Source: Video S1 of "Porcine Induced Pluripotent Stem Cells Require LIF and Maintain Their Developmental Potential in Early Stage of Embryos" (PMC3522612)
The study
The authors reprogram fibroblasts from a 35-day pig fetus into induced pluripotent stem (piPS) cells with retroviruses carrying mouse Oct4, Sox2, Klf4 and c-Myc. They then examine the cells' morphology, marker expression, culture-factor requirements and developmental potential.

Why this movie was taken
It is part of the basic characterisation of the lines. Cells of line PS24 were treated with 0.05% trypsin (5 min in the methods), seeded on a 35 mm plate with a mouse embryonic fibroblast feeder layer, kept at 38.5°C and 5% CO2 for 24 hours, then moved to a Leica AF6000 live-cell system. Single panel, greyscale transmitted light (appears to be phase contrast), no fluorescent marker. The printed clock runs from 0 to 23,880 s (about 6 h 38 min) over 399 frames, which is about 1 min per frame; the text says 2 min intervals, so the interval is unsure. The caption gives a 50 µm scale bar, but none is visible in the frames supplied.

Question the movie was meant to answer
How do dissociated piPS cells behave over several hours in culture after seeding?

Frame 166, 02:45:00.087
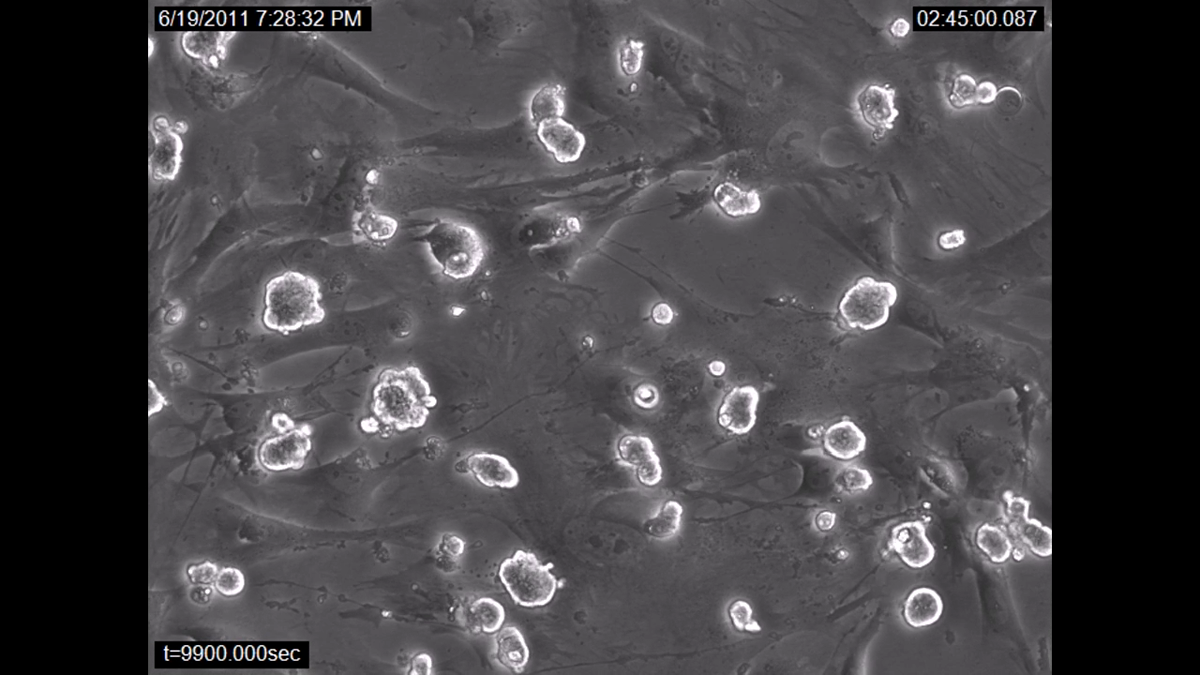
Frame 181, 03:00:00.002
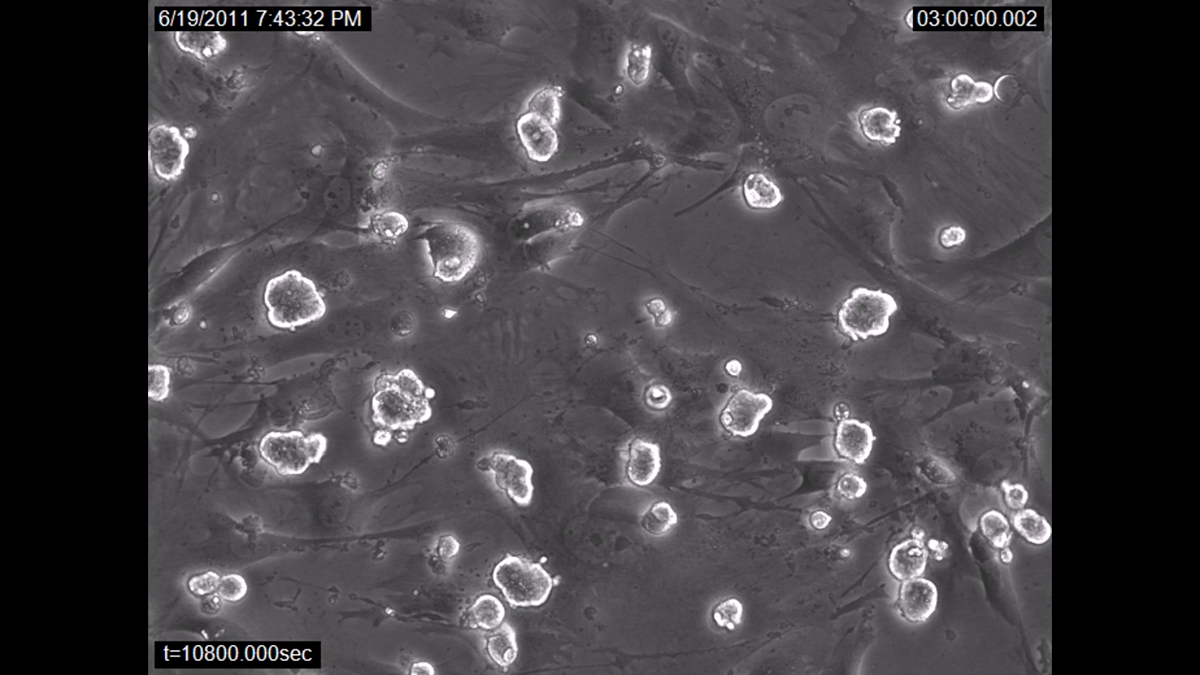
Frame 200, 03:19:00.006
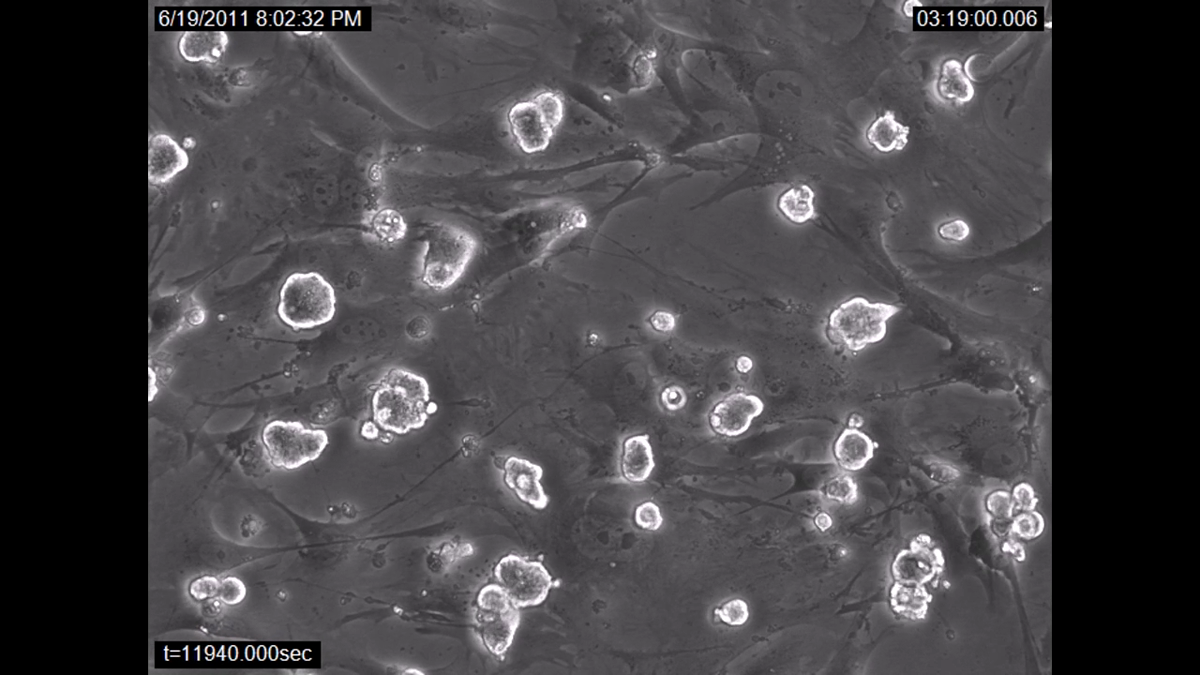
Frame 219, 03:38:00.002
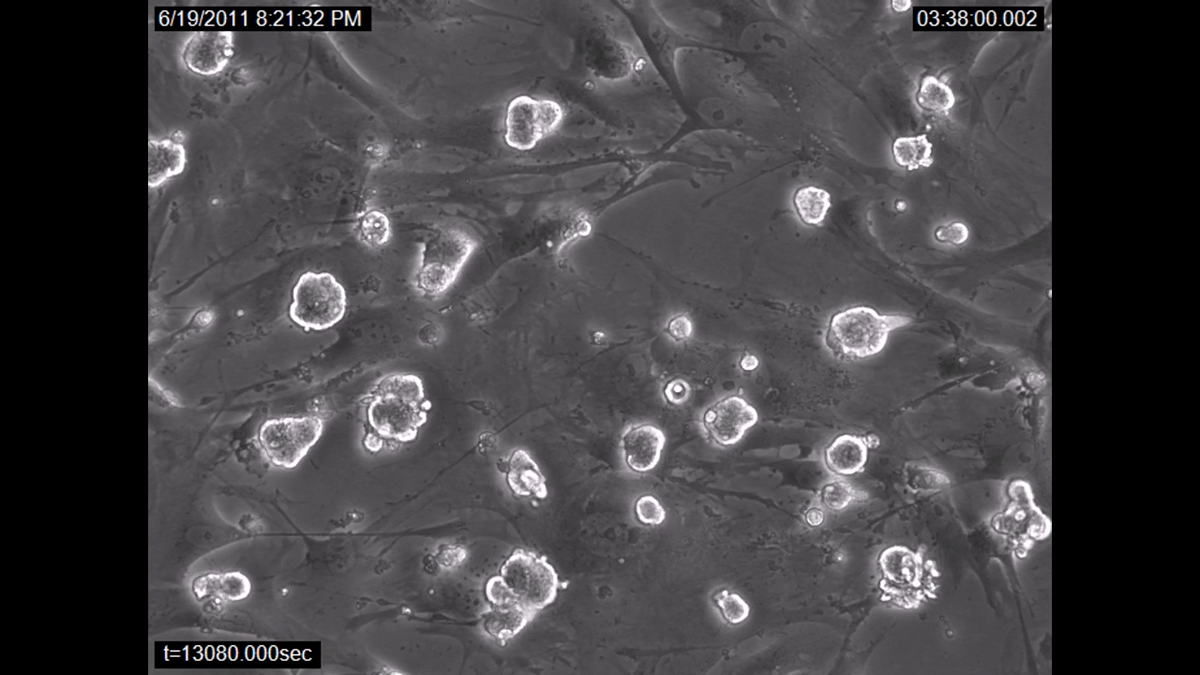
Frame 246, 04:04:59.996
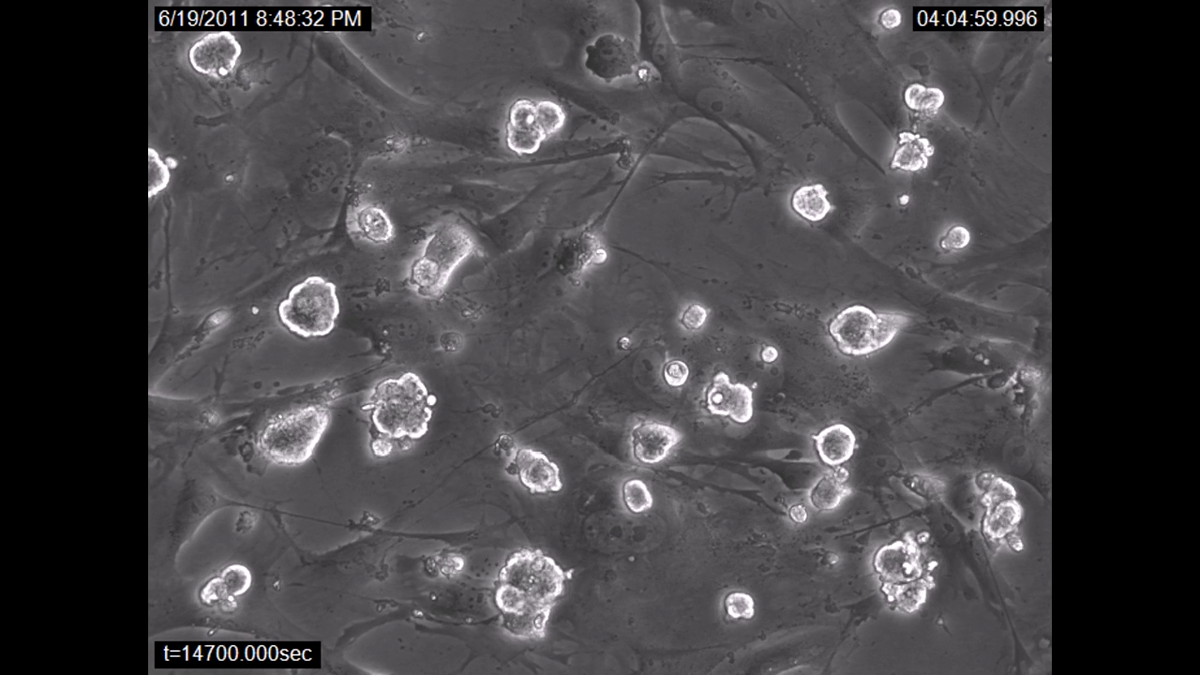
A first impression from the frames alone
Satellite bodies appear to travel once around a compact group in about two hours, suggesting rotation of the group or surface transport. Seen: the satellites lie on the left flank at 2:39-2:45, on top at 3:00-3:19, at upper right at 3:24-3:38, at lower right by 3:47, underneath at 3:58-4:21, at lower left at 4:27-4:32 and at upper left by 4:44-4:51. Each step is clockwise, which adds up to roughly one turn. The notes record the satellites only as passed or shared with the dim cell. Inference: the whole aggregate may be rotating, or its cortex may carry attached bodies by rearward or tangential flow. Passive debris would not be expected to circulate in one direction. Established knowledge: small adherent epithelial groups can rotate coherently when their cells share a polarity. Weak points: satellite identity is uncertain while they touch the dim cell at about 3:58-4:27, and a nub on the group's outline does not clearly turn with them, so surface movement or feeder-driven shuffling may fit better than rigid rotation. Before 2:39 the satellites stay mostly on the left and top flanks, without a steady direction.

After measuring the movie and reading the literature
One pig stem-cell clump turns full circle
In this movie one compact clump of pig reprogrammed stem cells, and no other clump measured, turns as a nearly solid body through about one full circle in roughly two hours, in starts and stops; what drives it was not tested.

One compact clump of pig induced pluripotent cells on mouse feeder fibroblasts makes about one clockwise turn in two hours. It is a single event: none of 43 tracklets from other objects did the same. What drives it could not be tested, because the movie has no perturbation and the feeder beneath the clump is hidden.

The first reader saw satellites travelling round the edge and leaned toward surface movement, because a nub seemed not to turn. The pixels show that the clump itself turns. A granular satellite passes from the left flank over the top and down the right to the underside, and small nubs go round in the same direction. Ignoring the satellite, I unwrapped the clump in polar coordinates. From frame 165 to 290 the interior turned 379 degrees and the rim 380. Five rings from near the centre to the edge gave 356 to 420 degrees, and reversed playback reversed the sign. Cortical flow over a still core is therefore very unlikely. Feeder rings turned only 24 to 40 degrees, within the error shown by blank patches (up to 94), and a synthetic rotation was recovered exactly. Drift is slow and smooth.

The satellite matches the clump's angle until about frame 258. Then two bodies lie in the same place and one leaves with the dim cell, so the satellite's own full circuit is unproven.

Several measurements weigh against a programmed spin. The clump swings both ways before frame 160 and turns back by about 80 degrees soon after frame 300. Within the turn, bursts near 7 degrees per minute alternate with near-stops. Ten-minute blocks are almost uncorrelated, and random turning gives such a run about 1.6% of the time in one clump, more often in the best of many. Other objects show mixed directions, which argues against medium flow and shared handedness. Two strong alternatives viewed were reshaping. Traction by the clump's own cells is the likeliest motor, by inference only.

The source paper uses the movie to say that cells and clusters aggregate into 3D colonies; the figures opened, 1, 4 and S2, show stills. The nearest known work shows small T84 epithelial clusters rotating like discs in either direction without confinement. What remains new is one stop-start, reversible example in a pluripotent aggregate on feeders, for which I found no report. Labelled nuclei in many clumps, with traction or myosin tests, would show whether this is true collective spinning or chance tumbling.

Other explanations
1. Surface or cortical transport round a still clump. Against: texture at r 4-8 px turns as much as the rim. 0.03.
2. Different satellites at different times. Unresolved after about 260, but rotation was measured without the satellite. As explanation of the turn: 0.01.
3. Feeder or neighbour tugging. For: bursts and pauses, contact with the dim cell through the satellite at about 233-258, and a small feeder-ring rotation of the same sign. Against: that rotation is within the blank-patch spread. Feeder beneath is unseen, so not tested. 0.3.
4. Medium flow or stage motion. Against: smooth drift; other objects do not turn together (17 net positive, 26 net negative tracklets after removing this clump). 0.03.
5. Random rotational tumbling, with this clump the selected extreme. For: reversals, weak serial correlation, 0 of 43 others. Compatible with real rotation, and overlaps rival 3. About 0.55.

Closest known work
Nearest opened: PMC9943890 (by passage). Freely expanding T84 epithelial clusters rotate like discs; small round ones rotate, large or merged ones do not, with clockwise and anticlockwise equally likely. Same: small round cohesive group, near-rigid rotation without imposed confinement. Differs: carcinoma clusters spreading on plastic, no feeder, many clusters, persistent direction. It also reviews coherent rotation in breast acini and MDCK aggregates. Left as new: one instance in a 3D pluripotent aggregate on fibroblasts, with reversals and stop-start motion.
PMC6904747 (opened by passage): keratinocyte colony motion on 3T3 feeders; it cites a paper titled 'Rotation is the primary motion of paired human epidermal keratinocytes' (not opened).
PMC11595361, PMC5428844, PMC4110749 (opened by passage): pluripotent colony or cell motility; no rotation passage found.
PMC12714399 and PMC4686989 (abstracts only): rotational collective migration; model of coherent rotation.

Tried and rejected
First segmentation merged the clump with neighbours; replaced by a distance-transform tracker. Automatic satellite track after about 260 discarded. Two other candidate rotators, -149 and +113 deg, were viewed and are reshaping, merging or shedding bodies rather than cleanly turning; the third-ranked, +120 deg at (353,139), was not viewed. Common handedness rejected: other-object tracklets are 17 positive, 26 negative. A check's 20 against 26 includes three windows of this same clump, corrected here. No micrometre values, as no scale bar is visible. Times follow the printed clock and would double if the stated 2-min interval were right.

